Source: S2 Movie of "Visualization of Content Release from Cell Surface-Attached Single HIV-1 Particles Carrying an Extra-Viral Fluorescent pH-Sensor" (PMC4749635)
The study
The authores image individual HIV-1 pseudoviruses (HXB2 Env) on living target cells, using two fluorescent labels to ask where the virus goes and whether it fuses with the cell in a pH-neutral environment.

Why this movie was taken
It follows a single particle carrying both labels. Green is EcpH-ICAM, a pH sensor on the outside of the viral membrane: bright at neutral pH, almost fully quenched near pH 6.3. Red is mCherry from Gag-imCherry, a pH-insensitive marker inside the virus that can leave if the viral membrane is opened. Overlap looks yellow. Particles were bound in the cold to CV-1 cells expressing CD4 and CXCR4, then imaged at 37°C in a single plane; the cells themselves are unlabelled. One panel; the grey outline appears to mark the particle being followed. One frame about every 3 s; the printed clock runs from 0 to about 21 min 55 s. Scale bar 5 µm.

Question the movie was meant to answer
Do the particle's red and green signals change over time, and if so, which, when and how abruptly?

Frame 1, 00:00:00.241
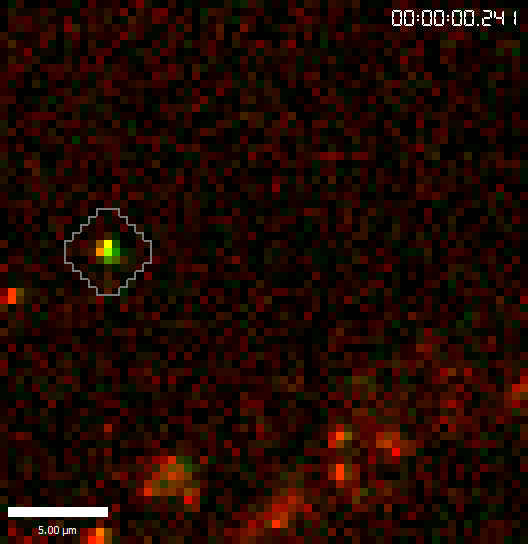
The followed HIV-1 pseudovirus starts with its membrane closed, as far as mCherry can report, and its outer face in near-neutral surroundings: mCherry and EcpH-ICAM share one compact spot inside the outline. The slight offset between them is also seen in neighbouring spots, so it probably reflects channel registration rather than separation of core and envelope.

From other work, HXB2 Env binds CD4, then CXCR4, and refolds to merge the viral and cell membranes. This needs no acid, so fusion could occur at the plasma membrane or after endocytosis. Viral protease frees much of the mCherry from Gag during maturation, so a fusion pore lets it escape into the cytosol. EcpH-ICAM instead reports the pH outside the virus, dimming reversibly if a carrying endosome acidifies. Loss of mCherry with EcpH-ICAM retained would therefore suggest membrane opening at neutral pH, by fusion or by lysis; loss of EcpH-ICAM alone would suggest acidification.

The CV-1 cells are unlabelled, so this particle could be at the surface, where cold binding should have left it, or already in a neutral endosome. Several spots and diffuse patches elsewhere are dominated by mCherry-channel signal; they may be particles with little sensor, particles already in acidic compartments, or cell autofluorescence.

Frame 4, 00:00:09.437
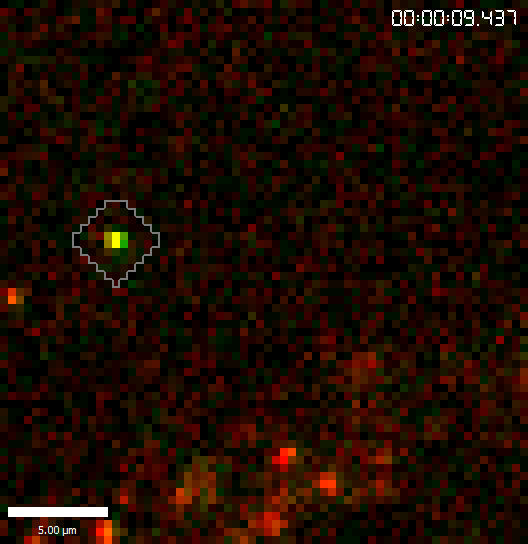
The followed pseudovirus keeps both labels, so there is still no sign of membrane opening or acidification. It shifts by only about 0.6 µm in 9 s, while EcpH-ICAM stays bright and mCherry stays with it. The two signals separate slightly at about 3 s and overlap again afterwards; this is probably motion between channel exposures added to the fixed offset. Such a small shift could be a virus jostling on the membrane or a slow neutral endosome, so its location remains open.

One mCherry-dominated spot elsewhere behaves differently: it travels nearly 3 µm, about 0.3 µm/s, in one consistent direction, while its neighbour moves less than 1 µm. A spot near the field edge stays put, which argues against stage drift. In other cells, vesicles carried along microtubules by motors move this way, so the faster spot is probably inside a cell. Its weak EcpH-ICAM signal would fit a virus in an acidic endosome, but an autofluorescent lysosome would look similar.

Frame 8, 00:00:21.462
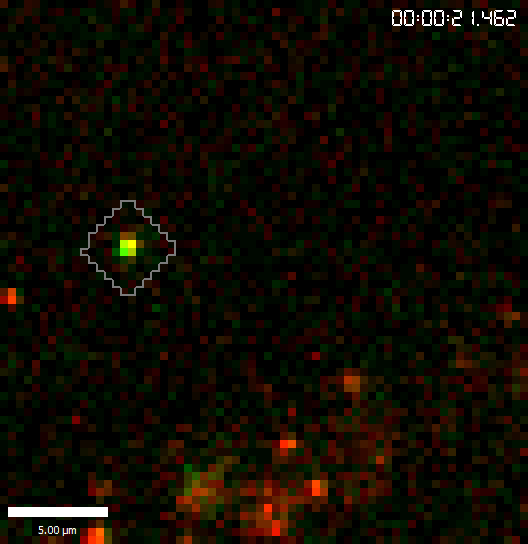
The followed pseudovirus still gives no sign of membrane opening or acidification: mCherry and EcpH-ICAM both persist to 21 s. Their balance flickers, with EcpH-ICAM dominating at about 12 and 18 s, but mCherry overlaps it strongly again at 21 s. Lasting mCherry release should not reverse like this, so small motions between exposures and noise explain it better. The fall in background mCherry-channel signal is field-wide, so it is not viral content loss.

The particle ends only about 0.7 µm from where it began. It drifts back slightly, then steps roughly 0.8 µm between 15 and 18 s. Such uneven motion fits a virus tethered to a mobile membrane or a briefly moved neutral endosome, and cannot separate them.

The two bright mCherry-dominated spots beyond it now show no sustained directed run, and one shuttles back and forth by about a micrometre. Pauses and reversals are known for motor-driven vesicles, so an intracellular location remains plausible, but this shuttling alone does not prove transport.

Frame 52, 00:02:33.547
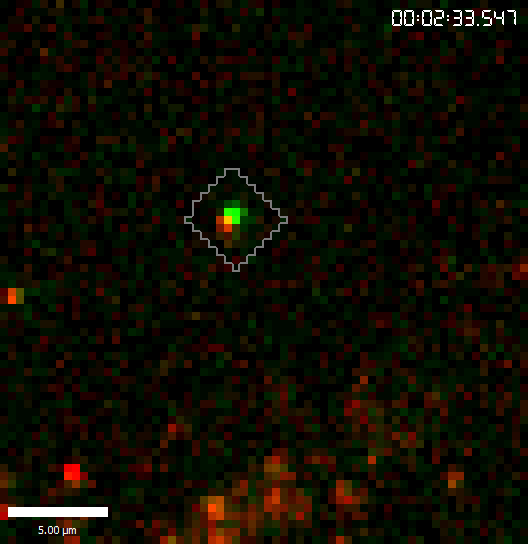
The followed pseudovirus becomes more mobile while both its membrane barrier and its neutral surroundings appear intact. It swings out by about 1.2 µm by 27 s and returns by about 39 s, then makes slow, uneven excursions, including a partial reversal between about 87 and 108 s. By 153 s it lies about 5.5 µm from its position at 21 s, with nearly 4 µm covered in one main direction over the last 45 s. The edge spot hardly moves, so this is real motion. Its net progress of under 0.1 µm/s could reflect a virus carried along the surface by receptors coupled to actin, or intermittent transport in a neutral endosome; neither is established.

EcpH-ICAM stays bright and mCherry persists. They separate at about 66 s, overlap again, then separate by roughly 0.5 µm now. That exceeds a virion's diameter (known to be about 0.1–0.15 µm), but mCherry leans slightly to this side through most of the interval, as it does at the edge spot. A fixed channel offset plus movement between exposures therefore explains it better than core release.

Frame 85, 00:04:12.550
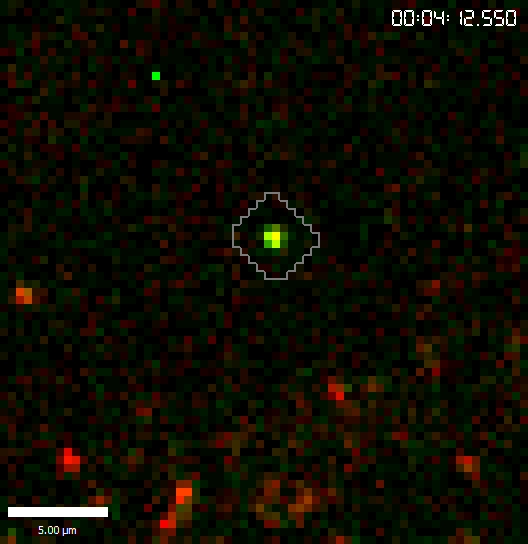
The followed pseudovirus still shows no membrane opening or acidification at 252 s, with mCherry again overlapping bright EcpH-ICAM. The two separate at about 204 s, rejoin by 207–216 s, separate by more than 0.5 µm at 225 s and rejoin by 234 s. Full return each time, with mCherry lying on the side it usually favours, fits the fixed channel offset plus motion between exposures rather than core release.

Its motion is now a shuttle. It advances about 2 µm by 168 s, backs up more than 2 µm by 204 s, jumps nearly 3 µm forward in 15 s (about 0.2 µm/s), then slows and drifts back. It ends only about 2.3 µm from its 153 s position, so the earlier run was not sustained. Neighbouring spots move about 0.6 µm or less, which rules out stage drift as the main cause. Reversals along a similar axis could come from opposing motors on a neutral endosome, or from a surface virus riding a moving protrusion; bright EcpH-ICAM allows both.

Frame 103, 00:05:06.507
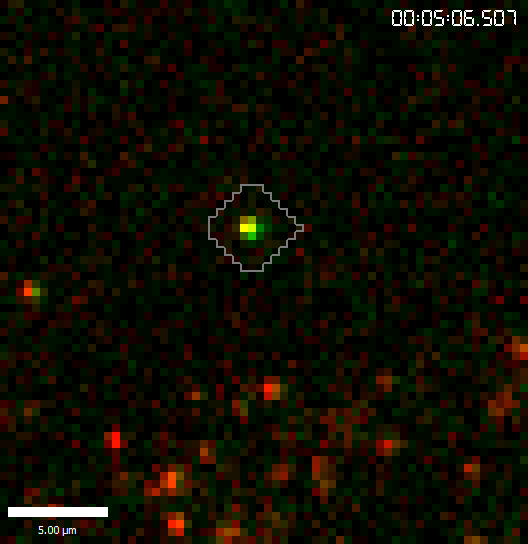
The followed pseudovirus still appears closed and in near-neutral surroundings at 306 s: EcpH-ICAM stays bright, and mCherry, partly separated from it at about 261 and 270 s, overlaps it again from 279 s. mCherry sits on the same side even as the particle changes direction, and neighbouring spots, including the edge spot, show a similar offset. Channel registration therefore accounts for much of the separation, with motion between exposures adding to it.

The particle's large excursions have subsided. It moves in back-and-forth steps of roughly a micrometre or less and ends about 1.3 µm away, barely moving over the last 9 s. This fits a paused endosome or a virus on a mobile patch of membrane.

Two mCherry-dominated spots travel about 3.3 and 2.5 µm, unevenly and in roughly opposite directions, while the edge spot hardly moves. Drift cannot do that; independent vesicle transport is likely, though their contents remain uncertain.

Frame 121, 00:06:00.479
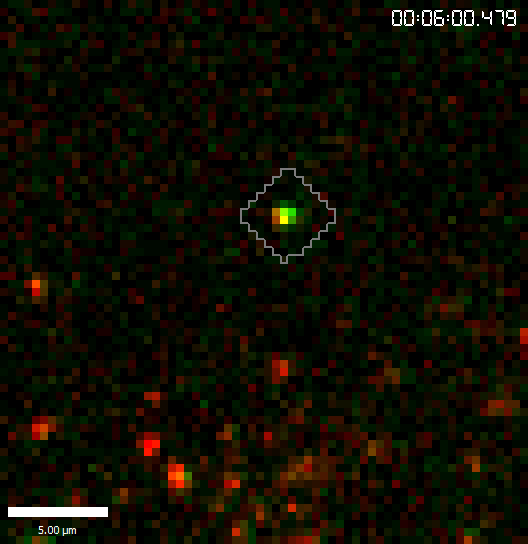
The followed pseudovirus still shows no membrane opening or acidification at 360 s: EcpH-ICAM stays bright and mCherry stays with it throughout. mCherry again lies mainly on its usual side, with a similar offset in some neighbours, which supports channel registration over core release.

After wandering within about 0.8 µm until 336 s, the particle advances about 1.5 µm by 348 s (0.12 µm/s), slips back about 0.8 µm by 357 s, then jumps about 1.3 µm forward in 3 s (0.4 µm/s). The net 1.9 µm shift therefore hides a stop, a reversal and a fast step. The last step reaches speeds that motor-driven endosomes show in other cells, but a surface virus on a moving protrusion could also jump this far once. The nearest mCherry-dominated spot shifts about 1.3 µm in the same net direction without showing the reversal, and two other spots hardly move, so a shared movement of the cell is not a sufficient explanation. Surface versus neutral endosome remains open.

Another mCherry-dominated spot shuttles by 1.5–2 µm beside a nearly stationary neighbour, reinforcing independent vesicle transport as its likeliest explanation.

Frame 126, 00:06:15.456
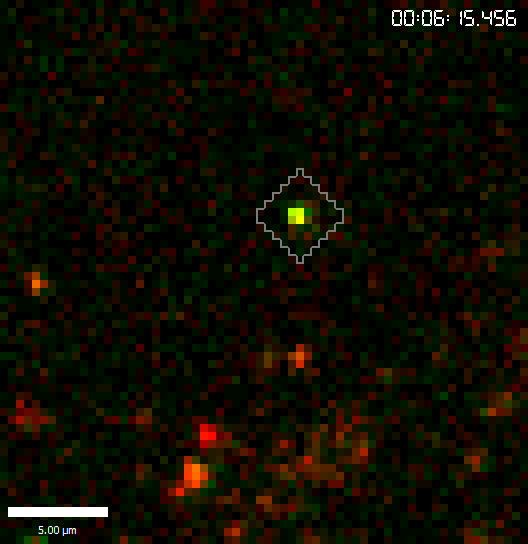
The followed pseudovirus still appears closed and in near-neutral surroundings at 375 s: EcpH-ICAM stays bright and mCherry overlaps it tightly in the last two frames. At about 369 s, mCherry briefly lies on the side opposite its usual one. A fixed channel offset cannot do that alone, so motion between exposures must contribute as well. The rapid return to overlap argues against core release.

The particle's forward burst ends. It now jitters in steps of up to about 0.8 µm, with a net shift of only about 0.5 µm, as expected of either a tethered surface virus or a paused neutral endosome.

A bright mCherry-dominated spot travels about 3 µm, fastest between 366 and 372 s (about 0.3 µm/s), and passes within roughly 1.3 µm of its slower neighbour without merging. The neighbour moves less than 1 µm and the edge spot barely shifts, so this is probably independent vesicle transport along a cytoskeletal track.

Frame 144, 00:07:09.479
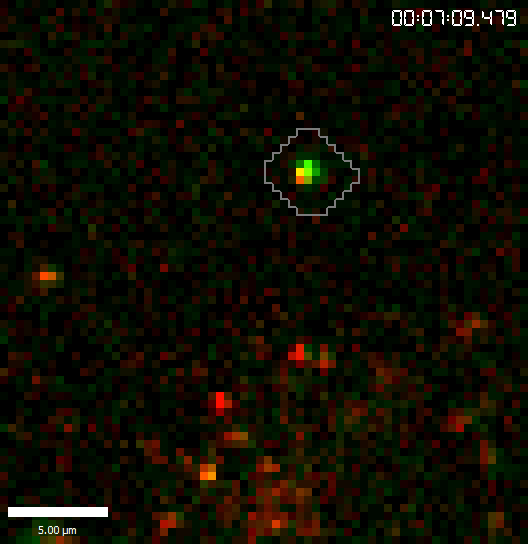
The followed pseudovirus still shows no membrane opening or acidification at 429 s: EcpH-ICAM stays bright, and mCherry, pulled to one side at about 385 s, overlaps it again from 394 s. Their partial separation now is no larger than earlier reversible ones.

Its motion becomes a shuttle again, then stalls. It moves about 0.8 µm forward, reverses over roughly 18 s, advances about 1.6 µm between 402 and 411 s (about 0.2 µm/s), then creeps on. The edge spot drifts only 0.6 µm over the whole interval. Bursts and pauses could reflect intermittent motors on a neutral endosome, or a surface virus on actin-driven membrane.

Among the mCherry-dominated objects, a small spot gradually separates from its bright neighbour, reaching about 3 µm, while another shows a dim tail of about 2 µm at 385-402 s that later looks like a separate faint spot. These are probably vesicles parting or tubules extending; at this resolution, fission cannot be distinguished from two closely spaced vesicles moving apart.

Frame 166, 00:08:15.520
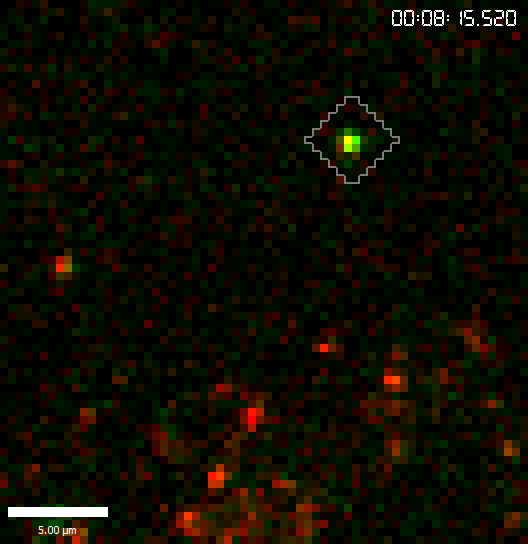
The followed pseudovirus still appears closed and in near-neutral surroundings at 495 s: EcpH-ICAM stays bright throughout, and mCherry, mostly toward its usual side at first, overlaps it closely from 450 s. More than eight minutes at 37°C have brought no visible membrane opening or acidification.

Its stall ends with a reversal of about 1.3 µm by 441 s. It then advances some 3.7 µm over 54 s, pausing between 462 and 474 s. This stop-and-go travel again fits a neutral endosome on intermittent motors or a surface virus coupled to actin. The edge spot, my usual fixed reference, creeps about 0.9 µm in nearly the same direction as the particle's net 2.6 µm shift, so slow cell movement or drift may supply part of it, but not the reversal.

Among the mCherry-dominated objects, a bright spot shuttles by up to 2 µm, while another appears to cover about 2.4 µm in 9 s (0.27 µm/s) before halting. Both resemble independent vesicle transport, though 9–12 s gaps leave identities uncertain.

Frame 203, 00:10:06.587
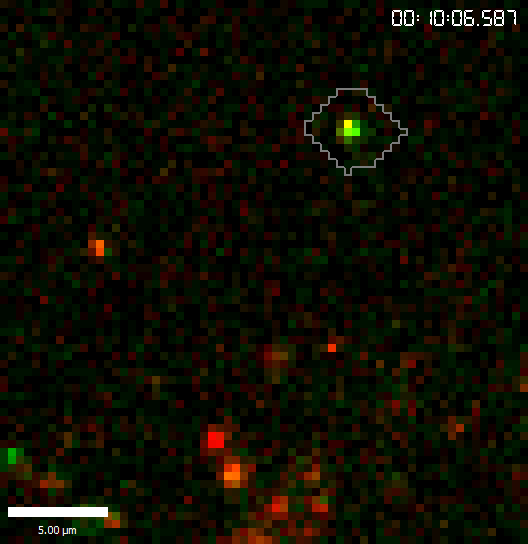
The followed pseudovirus still shows no sign of membrane opening or acidification at 606 s. EcpH-ICAM stays bright, and mCherry, shifting between sides, overlaps it throughout; its smaller footprint now is within earlier flicker.

The particle shuttles without net progress: it swings forward by about 1.2 µm at 507 s, falls back about 2 µm by 531 s, lingers, then advances about 1 µm after 588 s, ending only about 0.7 µm from its start. Single 3 s steps reach about 1.1 µm (nearly 0.4 µm/s), fast enough for bursts of motor transport but not exclusive to it, so surface versus neutral endosome stays open.

The edge spot is no longer a fixed reference: it creeps about 2 µm in one direction (about 0.02 µm/s), and some other mCherry-dominated spots shift similarly. Slow cell movement or drift probably contributes, so small net displacements of the virus are uncertain.

Between about 528 and 543 s, an EcpH-ICAM spot with little mCherry enters at the field edge. It could be a virus that has already released mCherry, a poorly mCherry-labelled virus, or a sensor-bearing vesicle; no loss was seen.

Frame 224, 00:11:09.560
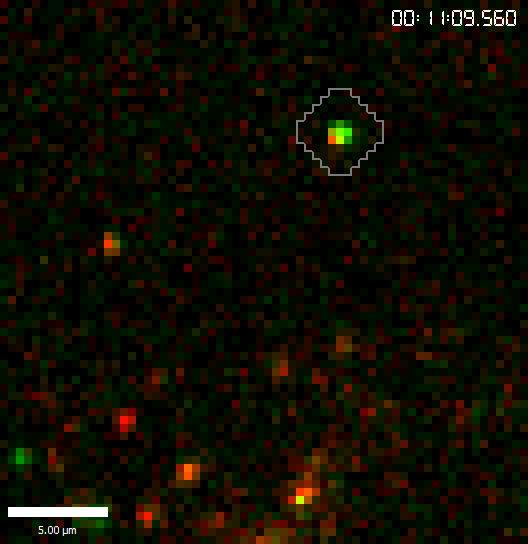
The followed pseudovirus still shows no membrane opening or acidification at 669 s: EcpH-ICAM stays bright and mCherry stays with it. mCherry lies toward one side in the last two frames, but no farther off than in earlier, reversible separations.

After a step of about 0.7 µm, the particle lingers within roughly 0.3 µm until 660 s, then moves about 1.3 µm in 9 s (0.15 µm/s). Meanwhile the edge spot, the EcpH-ICAM-only spot and a faint third spot all creep 0.5-0.7 µm one way, suggesting shared cell movement or drift. The virus's final step runs against that creep, so it is its own motion; a surface virus and a neutral endosome both remain possible.

Two bright mCherry-dominated spots approach to about 1.1 µm without visibly merging. One then travels 4.6 µm net in bursts of up to about 0.26 µm/s with a brief reversal; the other stays near its place until a 2 µm move after 660 s. Their independent timing again suggests separate vesicle transport.

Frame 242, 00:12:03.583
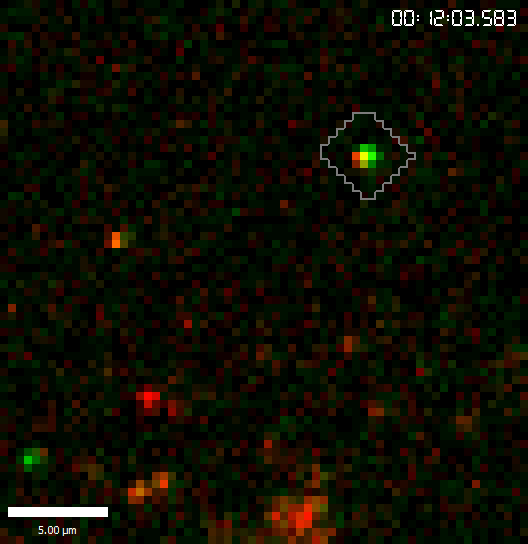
The followed pseudovirus still shows no membrane opening or acidification at 723 s: EcpH-ICAM stays bright, and mCherry, shifted slightly to its usual side at the end, overlapped it tightly just 9 s earlier. The edge spot shows the same offset now, again pointing to channel registration and motion rather than core release.

The virus steps about 0.7 µm, stays nearly still from 678 to 705 s, then moves another 0.8 µm or so by the end. The edge spot and EcpH-ICAM-only spot creep about 0.4-0.5 µm, so shared cell movement or drift may add to its net 1.7 µm. A tethered surface virus and a paused neutral endosome both still fit.

Two mCherry-dominated spots meet at about 696 s, yet two are again distinguishable from 705 s, which looks more like vesicles passing or briefly touching than lasting fusion. Another moves about 2 µm between 687 and 705 s, then apparently reverses, covering roughly 3 µm in the last 9 s (0.35 µm/s). This suggests motor-driven transport, if it is the same spot.

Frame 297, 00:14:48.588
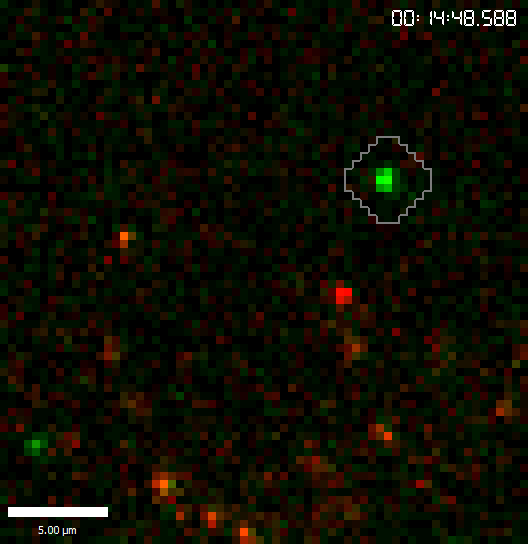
The followed pseudovirus has now probably lost its membrane barrier while its surface stays in near-neutral surroundings. mCherry holds steady to 831 s, falls by about two-thirds by the next frame at 834 s, leaves a faint trace at 837–840 s and is at background by about 843 s. Most of the loss therefore fits within 3 s, as expected for a small protein escaping through a hole; in earlier work iCherry left virions almost at once when a pore formed (PMC3739801). EcpH-ICAM and the edge spot's mCherry do not change, so acidification, bleaching and defocus are unlikely.

EcpH-ICAM stays compact, whereas full merger with the plasma membrane should disperse it. Lysis is at least as likely as fusion: another movie of this study shows a virus on bare glass losing mCherry within one frame while keeping its sensor, and a later paper says such releases in a related study resisted fusion inhibitors and were read as spontaneous virolysis (PMC10510587). The same paper saw a surge in speed during endosomal fusion; here steps stay at 0.16 µm/s or less, then nearly stop after 849 s.

A mCherry-dominated spot, if it is the same one, lingers until 825 s and then covers about 11 µm in 18 s (0.6 µm/s, with a step above 1 µm/s), as motor-driven vesicles do.

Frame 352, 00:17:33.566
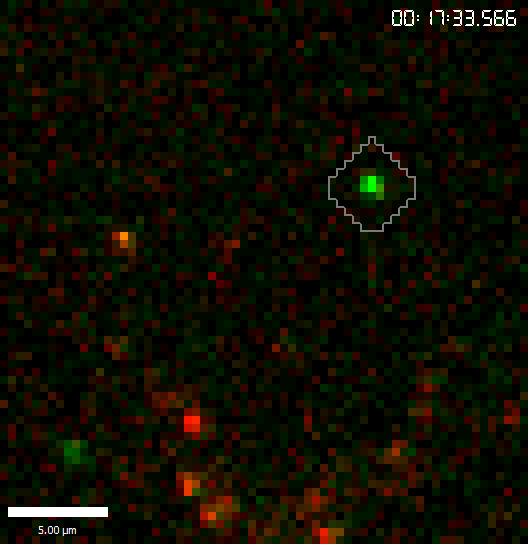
The followed pseudovirus remains in its post-release state: mCherry does not return between 888 and 1053 s, while EcpH-ICAM stays bright and compact. More than three minutes without mCherry makes lasting content loss much more likely than flicker or defocus, since the sensor stays sharp in the same plane. A bright mCherry-dominated spot persists too, which argues against general bleaching.

The opened particle has neither visibly acidified nor let its membrane label spread. Complete merger with the plasma membrane should have dispersed EcpH-ICAM, so lysis, a restricted pore or fusion within a small neutral endosome still fit. The particle stays within about 1.5 µm of its starting point and ends roughly 0.7 µm from it, which separates none of these.

The edge spot barely moves, while the EcpH-ICAM-only spot creeps about 2 µm, so drift of the whole field cannot explain that creep. The bright mCherry-dominated spot, if one object, turns back near 942 s and ends about 14 µm away, with fast bursts of up to 0.7 µm/s near 972 s, a pause with a 2 µm backward slip from about 987 to 1017 s, and further bursts. This is typical of motor-driven vesicle transport.

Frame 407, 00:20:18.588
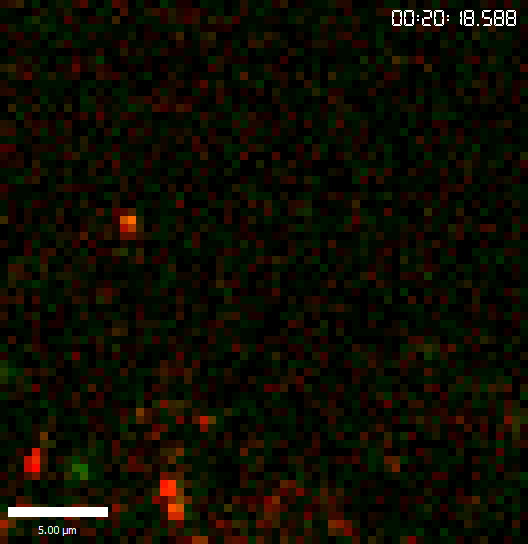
The opened pseudovirus now loses its remaining signal, and the loss is gradual. EcpH-ICAM is bright and compact until about 1149 s, has fallen by roughly half by 1161–1164 s, and sinks to background by about 1191 s, more than five minutes after mCherry began to go. This fade of some 40 s contrasts with the release of mCherry, most of which took one frame. The brightest part of the spot is clipped in the display, so a slow start could have been hidden.

The spot fades in place, shifting by no more than about 0.3 µm and without widening. Sideways departure is therefore ruled out, and a visible halo of spreading sensor is not seen, though dilution could hide one. Acidification around the particle would quench EcpH-ICAM without removing it: in another movie of this study, a virus that keeps its mCherry loses its sensor signal over about 15 s. Slow movement out of the single plane also fits, and with mCherry gone no pH-insensitive marker shows whether the particle remains. The EcpH-ICAM-only spot dims only slightly and the edge spot stays sharp, so general bleaching or field-wide defocus is unlikely.

Before the fade the virus drifts only about 1 µm, with no jump marking a departure.

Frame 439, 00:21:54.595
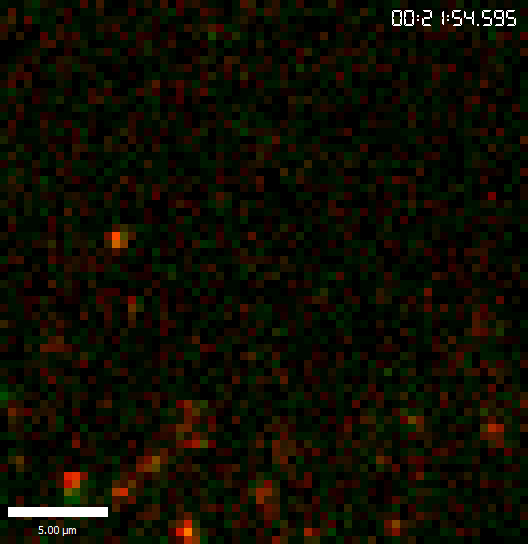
The followed pseudovirus shows no recovery: EcpH-ICAM stays at background and mCherry does not return through 1315 s. For a single frame at about 1270 s, smeared sensor and mCherry signals appear side by side about 5 µm from where the virus faded; this is probably a free labelled particle passing through the plane, not the lost one returning. Two minutes without signal make brief defocus less likely, but sustained acidification, sensor spreading into the cell membrane and departure from the plane all remain possible.

Overall, the virus lost its contents first, between 831 and 843 s, and its surface signal more than five minutes later in a slower fade. Its membrane probably opened at near-neutral pH; this movie alone cannot prove fusion over lysis, or place it in an endosome.

Elsewhere, a mCherry-dominated spot that has waited about 2 µm from the EcpH-ICAM-only spot joins it between 1251 and 1254 s. They stay overlapping or side by side for about a minute. When they briefly stand apart at 1308 s, the sensor is about as bright as before contact. This could be vesicle docking or chance proximity, but the lack of quenching gives no evidence of merger with a strongly acidic compartment.

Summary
HXB2 Env needs CD4 and CXCR4, not acid, to merge viral and cell membranes. An opened membrane lets free mCherry escape, while EcpH-ICAM on the virus surface reports outside pH.

The followed pseudovirus kept both signals for nearly 14 minutes at 37°C. It shuttled, paused and ran, ending about 14 µm from its start by 723 s. A reference spot moved about 6 µm in the same general direction, so cell movement or drift supplied part of this. Reversible separations of the labels reflected a fixed channel offset, shared by the reference spot, plus motion between exposures.

Between 831 and 843 s mCherry fell to background and stayed absent, while EcpH-ICAM remained bright and compact. The membrane therefore probably opened at near-neutral pH. EcpH-ICAM stayed bright until about 1149 s, then faded in place to background by about 1191 s and did not recover by 1315 s. Acidification, spreading of the sensor into cell membrane, or departure from the plane could explain this second loss.

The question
Both signals change, one after the other and at different speeds. mCherry goes first and abruptly: steady to 831 s, about two-thirds lost by the next frame 3 s later, and at background by about 843 s. EcpH-ICAM does not change at that moment. It follows more than five minutes later and gradually: a fade over about 40 s, down by half near 1161–1164 s; clipping of the brightest pixels could hide a slow start. Steady mCherry in the reference spot argues against bleaching or defocus. The frames support opening at neutral pH but do not separate fusion from lysis, or surface from endosome. Lysis deserves equal or greater weight: another movie of this study shows the same abrupt mCherry loss with retained sensor on bare glass, where no cell is present, and a later paper says such releases in a related study were not blocked by fusion inhibitors (PMC10510587).

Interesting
1. The opened virus held its membrane sensor compactly for over five minutes. Lysis explains this simply, because the envelope stays whole; a restricted pore or fusion confined to a small endosome would also do. I am sure of the delay, not its cause. An Env fusion inhibitor should prevent mCherry release only if fusion caused it, and raising cellular pH with NH4Cl after the second loss would reveal quenched sensor.

2. The virus slowed before it opened, not just afterwards: its average step speed fell from about 0.18 µm/s in the first three minutes to about 0.09 µm/s from 540 s until release, then to 0.05 µm/s and less. No surge in speed marked the opening, unlike the endosomal fusions in PMC10510587. Slowing could mean firmer attachment or a less mobile cell edge; one particle, low confidence. Actin inhibitors or nocodazole, with a labelled membrane, could test what moves it.

3. A sensor spot with little mCherry was joined by a mCherry-dominated object between 1251 and 1254 s and kept its brightness for about a minute beside it. This could be docking without acidification or chance overlap; low confidence. Rab5 and LAMP1 markers with three-dimensional imaging could distinguish them.

